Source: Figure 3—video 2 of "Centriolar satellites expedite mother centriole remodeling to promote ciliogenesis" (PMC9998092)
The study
The authors made mice lacking PCM1, the protein that scaffolds centriolar satellites (small granules without membranes around centrosomes and the bases of cilia), and ask what satellites do in cells that make one primary cilium or many motile cilia.

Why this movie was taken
Ependymal cells line the brain ventricles and carry many motile cilia. Primary ependymal cells were isolated from newborn (P0–P3) Pcm1−/− mice, grown in culture, and filmed live 16 days after serum withdrawal, which starts their differentiation. Video 1 is the wild-type counterpart (14 days); video 3 is another Pcm1−/− culture. This is a single greyscale panel that appears to be transmitted light; no fluorescent marker is described. High-speed video microscopy used a 60x water-immersion objective at 250 frames per second (4 ms per frame). The printed clock reads 0 ms in the first frame and 396 ms in the last usable one; the file has 299 frames but only about 101 distinct, so some images repeat. Scale bar 5 µm. No structures are labelled in the frames.

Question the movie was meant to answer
How do the cilia of cultured ependymal cells without PCM1 move, in rate and in relation to one another?

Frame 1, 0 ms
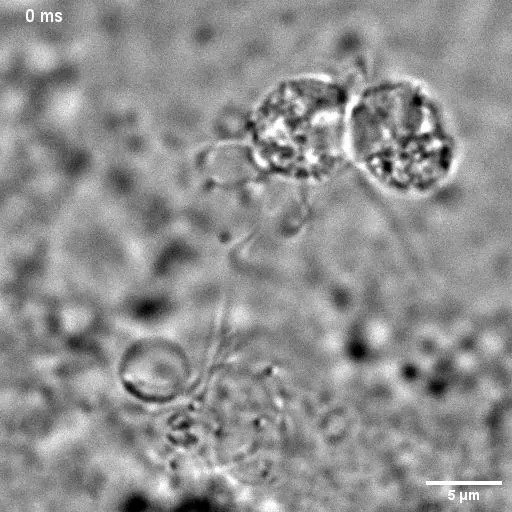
This ependymal cell, cultured from a mouse lacking PCM1, has grown motile cilia despite that loss. Several fine, nearly parallel processes rise about 6–7 µm from the granular cell in the lower part of the field, converging at their bases beside a smooth round body that is probably a bleb or vesicle. Their shape and length fit cilia, seen here by refraction alone.

In ependymal cells generally, each motile cilium grows from a basal body docked at the apical membrane. Dynein motors slide its microtubule doublets against one another, and anchoring turns sliding into bending. Neighbouring cilia normally beat at similar rates and in a common direction, coupled through the fluid and their aligned basal bodies, and so drive cerebrospinal fluid. Satellites, scaffolded by PCM1, are thought to deliver or regulate proteins at basal bodies, so their loss could alter how cilia are built, how fast they beat or how well they coordinate.

At 4 ms per frame, a beat lasting tens of milliseconds can be resolved. For now the tuft is caught in one posture, its shafts lying close together, which says nothing yet about rate or phase. The two rounded, granular cells above also bear fine processes, one curving from the left cell and one long and straight beside the right, so they may be ciliated cells that have rounded up.

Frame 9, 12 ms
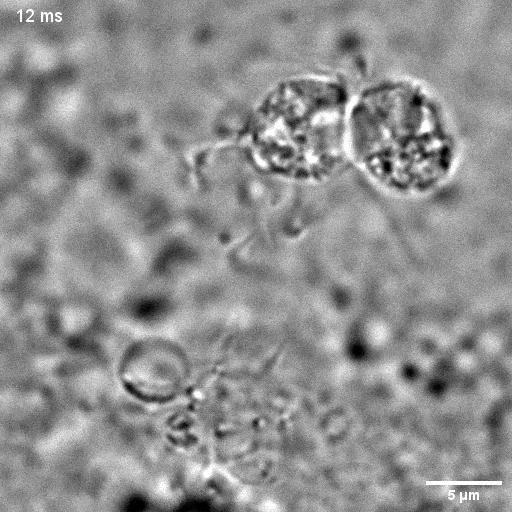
The mutant cilia are actively beating: within 12 ms the tuft beside the round body leans over and bends while its bases stay put. Its tips move roughly 1–2 µm in the first 8 ms, then the distal shafts fade, probably as they sweep out of the focal plane. Such fast, local bending about fixed bases fits dynein-driven doublet sliding, whereas drift would carry whole structures along. PCM1 is therefore not strictly required for motility here.

A neighbouring cilium, which seems to lie across the same cell, stays collapsed at its elbow until 8 ms, probably with its distal part pointing along the viewing axis. By 12 ms that part begins to extend away from the tuft, just as the tuft folds. These neighbours thus differ in posture and perhaps phase, though a flat view of a three-dimensional beat cannot prove discoordination.

The upper rounded cells bear motile cilia too: one flicks along the left cell's upper edge, and another, with a hooked end, reaches outward from its side. No full cycle is visible yet, so rate remains unknown.

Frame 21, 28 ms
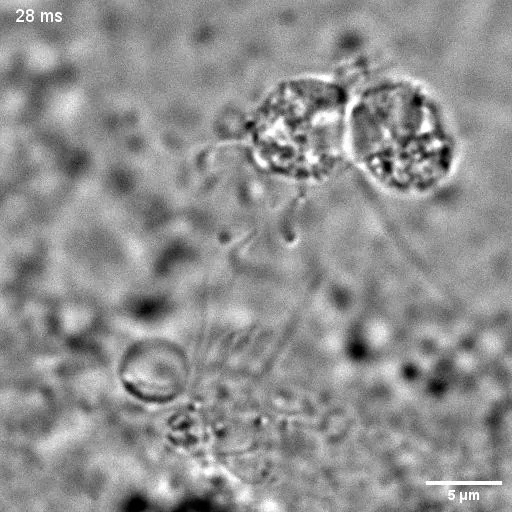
The mutant cilia are carrying bends through to extension, each keeping its base fixed. The cilium lying across the lower cell unbends beyond a stationary elbow: its tip advances about 4–5 µm by 24 ms, then nearly stops, as at the end of a stroke. Dynein sliding probably shifts the curvature along the axoneme, although a shaft rising into focus could exaggerate the extension.

The tuft, folded low at 16 ms, stands up beside the round body between 20 and 28 ms as several nearly parallel shafts. They are more upright than the leaning shafts of 0 ms, so this is probably a different phase; no cycle is complete and the rate is still unknown. The parallel shafts suggest local coordination survives. A further cilium, rooted about 3 µm from the elbow, meanwhile lies down flat, pointing away from the tuft.

The rounded cells are now more convincingly ciliated: a long straight cilium extends from beneath the right one, while the left one's hooked cilium merely relaxes into a curve. Cilia on different cells, and facing different ways, need not share phase.

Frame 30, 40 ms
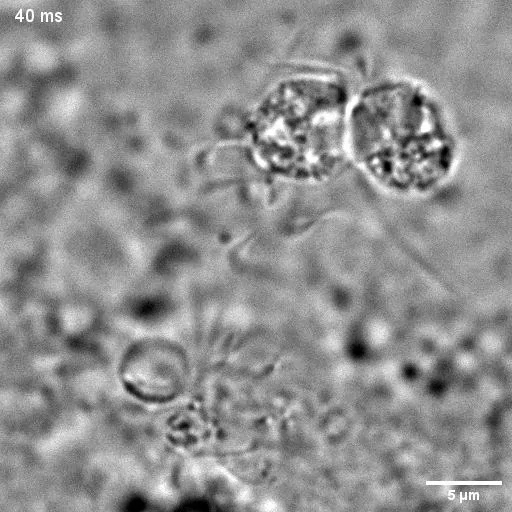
The mutant cilia are reversing out of extension, and not all together. The cilium lying across the lower cell stays outstretched until 32 ms, then its visible distal part falls from about 7 to 2 µm by 40 ms, fastest in the first 4 ms, while its elbow holds still. An axoneme cannot shorten that way, so dynein sliding is probably curling the distal part or tilting it out of focus, as in a return stroke. The tuft lengthens until 32 ms, then subsides into a shorter, more splayed fan. It has not yet returned to the leaning posture it held at 0 ms, so one beat lasts longer than these 40 ms. The flat cilium rooted near the elbow begins to lift only at the end.

On the left rounded cell, a cilium folds flat along the upper edge as it did at 8 ms, 32 ms earlier, which would be about 30 Hz if this is one beat. A hooked cilium beneath that cell unfurls into an S-shaped wave. The process curving from its side and a kinked filament below barely move, so they may be pausing or immotile.

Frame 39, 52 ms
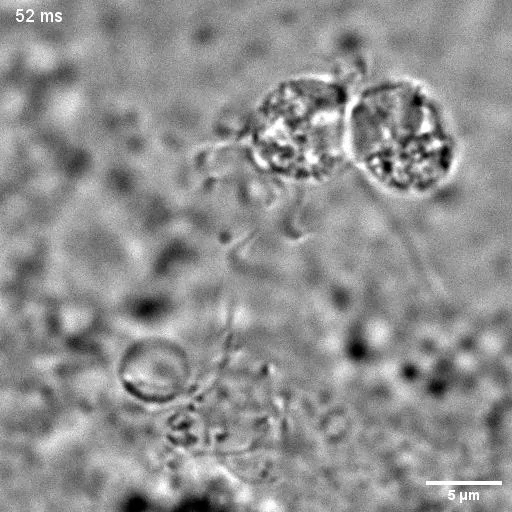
The mutant cilia are moving through different phases, each reshaping about a fixed base. The tuft gathers its splayed fan over 44–48 ms into a few long, curved shafts, close to the leaning posture of 0 ms, and by 52 ms they nearly overlap in one slender arc. This first return to an earlier posture gives a beat of about 48 ms, near 21 Hz, from a single cycle.

The cilium lying across this cell contracts to a compact spot at its elbow by 44 ms and stays there, so its distal part probably points along the viewing axis. The separate cilium rooted about 3 µm away, which lay flat at 28–32 ms, has swung up to meet that elbow by 48–52 ms. Beneath the left rounded cell, the S-shaped cilium reaches furthest at 44 ms, then folds back into a hook within 8 ms. Its upper-edge neighbour recoils toward the cleft, while the right cell's long cilium develops a bend. The mutant axonemes thus form and reverse bends quickly.

The kinked filament has held still for about one tuft beat, strengthening the case that it is immotile or not a cilium.

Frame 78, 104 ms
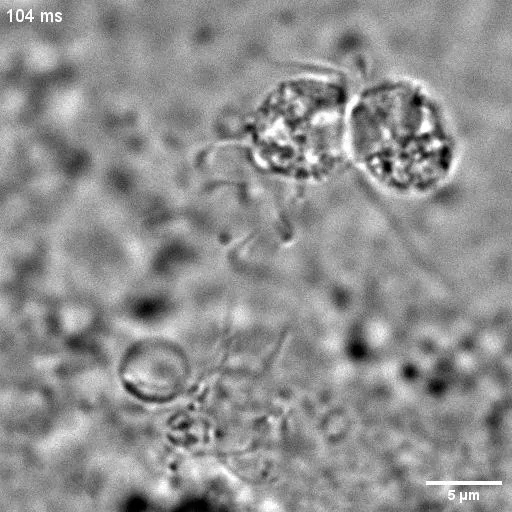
The mutant cilia keep a repetitive beat over this interval, and their recurring postures give clearer rates. The tuft goes from its leaning arc at 52 ms into a low fan by 60 ms, stands upright beside the round body from about 76 to 92 ms, then leans into a similar arc at 104 ms. One beat therefore takes roughly 50 ms, near 20 Hz, in line with the first cycle.

The cilium lying across the same cell is outstretched again at 76 ms, about 48 ms after its first extension, collapses by 92 ms and is extending again at 104 ms. It and the tuft share a similar rate and have stood extended together twice, which suggests partial coupling, probably through fluid, though two beats cannot tell coupling from similar rates. The cilium rooted near its elbow is slower: it stands upright at 56–68 ms and lies flat again at about 90 ms, roughly 60 ms after the last time, or 17 Hz.

The left rounded cell's upper-edge cilium lies flat at about 40, 76 and 104 ms, nearer 30 Hz, so rate differs between cilia. The kinked filament still does not move.

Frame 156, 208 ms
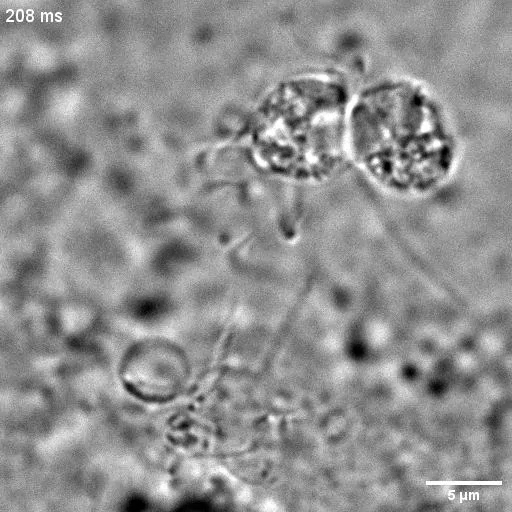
The mutant cilia sustain their beat, but the rates differ between neighbours. The tuft drops from its leaning arc at 156 ms into a low fan by 164-168 ms, stands upright beside the round body by 188 ms and leans again at 208 ms, so its cycle is near 52 ms, or 19 Hz. The cilium lying across the same cell extends fully at about 164 and 208 ms, collapsing between, nearer 44 ms or 23 Hz. At matching tuft postures (104, 156 and 208 ms) it is progressively more extended, so its phase is drifting; this weakens my earlier suggestion of a shared rate and coupling.

The left rounded cell's upper-edge cilium lies flat at 168 and 200 ms, supporting about 30 Hz. Each axoneme's dynein machinery probably sets its own rhythm here, with fluid coupling too weak to lock them. PCM1 loss could contribute, but so could sparse cilia and separate, rounded cells; only the wild-type culture can tell.

The kinked filament remains still.

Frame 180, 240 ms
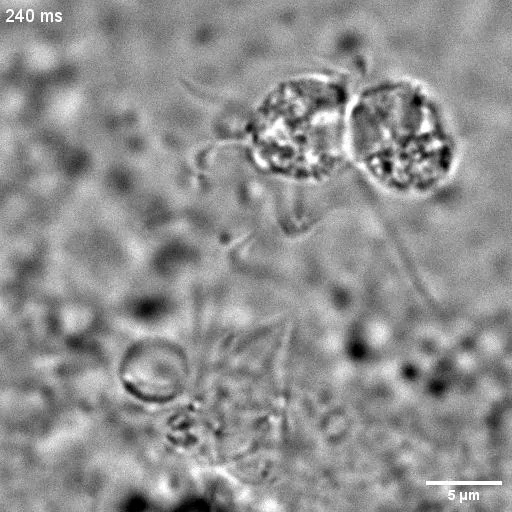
The mutant cilia keep beating without visible slowing, and these 32 ms cover less than one tuft cycle. The tuft folds from its leaning arc into a low posture by 216 ms, about 50 ms after its previous low fan, then stands beside the round body from 228 to 240 ms, again near 20 Hz. The left rounded cell's upper-edge cilium lies flat at 232 ms, 32 ms after the last time, which also fits its faster rate.

The cilium lying across the lower cell collapses to its elbow by 224 ms and is only starting to re-extend at 240 ms. The long shaft that stands up beside the elbow at 232–240 ms is a different cilium. It rises from its own base about 3 µm away, where it lay flat at about 212 ms, and its tip crosses in front of the elbow. Two cilia a few micrometres apart are therefore doing quite different things: one is upright while the other is still curled or pointing along the viewing axis.

The cilium beneath the left cell opens from a tight hook into a broad wave. The mutant axonemes therefore still form large bends; whether the waveform is normal needs the wild-type comparison.

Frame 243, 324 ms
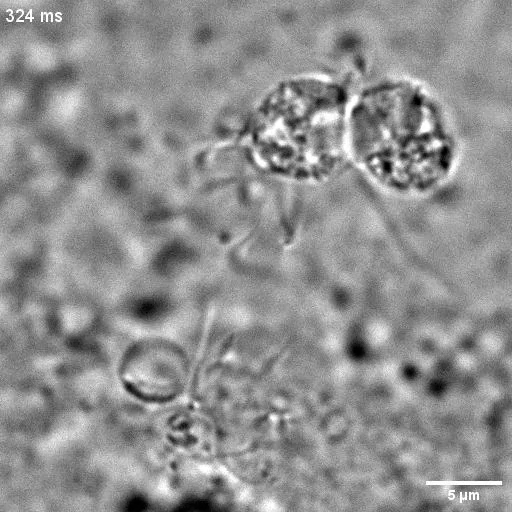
The mutant cilia keep beating, but their rates do not sort by cell: neighbours on one cell differ from each other. On the lower cell, the tuft lies low at 264–268 ms, stands upright by 280 ms, is folded again at 312–316 ms and upright at 324 ms, a cycle of about 44–48 ms. The cilium lying across that cell extends by 292–296 ms, collapses by 308 ms and is only beginning to rise at 324 ms, in keeping with its beat near 45 ms. Beside its elbow, the separate cilium lies flat at 268 ms, stands upright from its own base at about 296 ms and has curled by 316 ms; its flat posture last occurred nearly 60 ms earlier, about 17 Hz.

On the left rounded cell, the upper-edge cilium recoils into the cleft at 284 and 316 ms, still about 30 Hz. The cilium beneath that cell spreads into its wave at 272 and 308 ms, nearer 28 Hz, and one under the curved side process repeats only about every 60 ms. Cilia sharing a cytoplasm can thus beat almost twofold apart, so the cell's overall state cannot explain all of it; cilium length, load or axonemal make-up probably contributes. The kinked filament remains still.

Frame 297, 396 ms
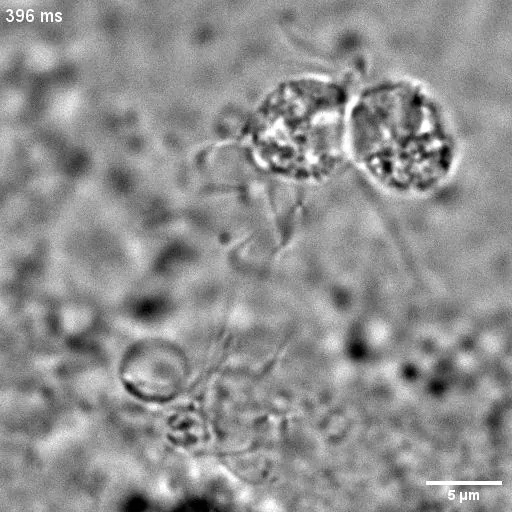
The mutant cilia complete another full cycle with no sign of stopping, but the neighbours on the lower cell are not locked together. The tuft stands upright at 324 and 376 ms and leans at 344 and 396 ms, a 52 ms beat (19 Hz). The cilium lying across that cell is fully extended at about 344 and 388 ms, 44 ms apart (23 Hz), and has only begun to rise when the tuft is upright at 324 ms but is well extended by 376 ms, so their phases are slipping. The separate cilium near its elbow lies flat at about 334 and 392 ms, close to 17 Hz.

The across-lying cilium collapses within about 12 ms yet takes roughly 20 ms to re-extend, so dynein sliding probably drives an asymmetric beat, although tilt out of focus could exaggerate it. The left rounded cell's upper-edge cilium still cycles near 30 Hz, and the kinked filament stays still.

Without PCM1, then, these axonemes sustain beating at about 17–31 Hz with only local coordination. In the study's wild-type culture the main tuft of cilia sweeps back and forth together every 23 ms or so, near 44 Hz. The mutant beat here is slower and less unified, though one small field of each cannot show that PCM1 loss is the cause.

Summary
The ependymal cells from this mouse lacking PCM1 bear motile cilia that beat throughout the 396 ms. Dynein-driven doublet sliding, known from other work, presumably bends each axoneme above its anchored base. On the lower cell, several tuft cilia move as a group: they drop into a low fan, stand nearly parallel (28 and 240 ms), then lean away from the round body (104 and 396 ms). The tuft passes through its low posture eight times, at about 16, 64, 120, 172, 216, 268, 312 and 360 ms. The mean period is about 49 ms, or 20 Hz, with intervals of roughly 44–56 ms.

Other cilia on the same cell keep their own time. The one lying across it extends and collapses about every 45 ms, or 22 Hz, and so drifts relative to the tuft; another, rooted about 3 µm from its elbow, swings between flat and upright about every 60 ms, or 17 Hz. On the left rounded cell, cilia cycle near 31, 25 and 17 Hz. The right cell's long cilium undulates without a clear repeat. A few processes, including a kinked filament, barely move. No beating cilium visibly slows or stops.

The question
Cilia without PCM1 beat at about 17–31 Hz, with local but not wider coordination. Rate is clearest for the tuft, from its eight passes, and for the left cell's upper-edge cilium, flat about every 32 ms. Tuft shafts move together at 28 and 240 ms. Their neighbour does not keep phase: with the tuft upright it has only begun to rise at 324 ms but is well extended by 376 ms.

In the study's wild-type culture, the main tuft sweeps back and forth in one shared direction about every 23 ms, near 44 Hz. Its second Pcm1−/− culture beats mostly near 16 Hz, with cilia pointing many ways. The mutant cilia therefore look slower and less coordinated, in rate and in direction. This movie alone cannot prove that PCM1 loss is the cause: the cells are few and partly rounded, culture age differs by about two days, and cilia leaving focus limit judgement of waveform and phase. Temperature also matters; rat ependymal cilia average 27.7 Hz at 30 °C and 36.4 Hz at 37 °C (PMC3555703).

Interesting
1. The curved process on the left cell's side and the kinked filament stay almost unchanged while nearby cilia beat. They could be immotile or immature cilia, or debris. I am confident that they barely move, but unsure what they are. Imaging live, then staining the same cells for acetylated tubulin and axonemal dyneins, would tell.

2. The tuft keeps a fairly regular rhythm while a cilium on the same cell slips in phase. Basal bodies might be aligned locally but not across the cell. The slip is fairly secure, since the two periods differ by about 4 ms over eight beats; the cause is a guess. Staining basal feet and raising medium viscosity in both genotypes would separate misalignment from weak fluid coupling.

3. Cilia on one cell differ almost twofold in rate: 31 against 17 Hz on the left cell. They share a cytoplasm, so a general shortage of ATP is an unlikely explanation; uneven length, load or axonemal composition could set the spread. If satellites help supply axonemal parts, their loss might make cilia less uniform, but that is a guess. Many cells should be measured with cilium length and focal depth recorded, alongside wild type and PCM1 rescue.

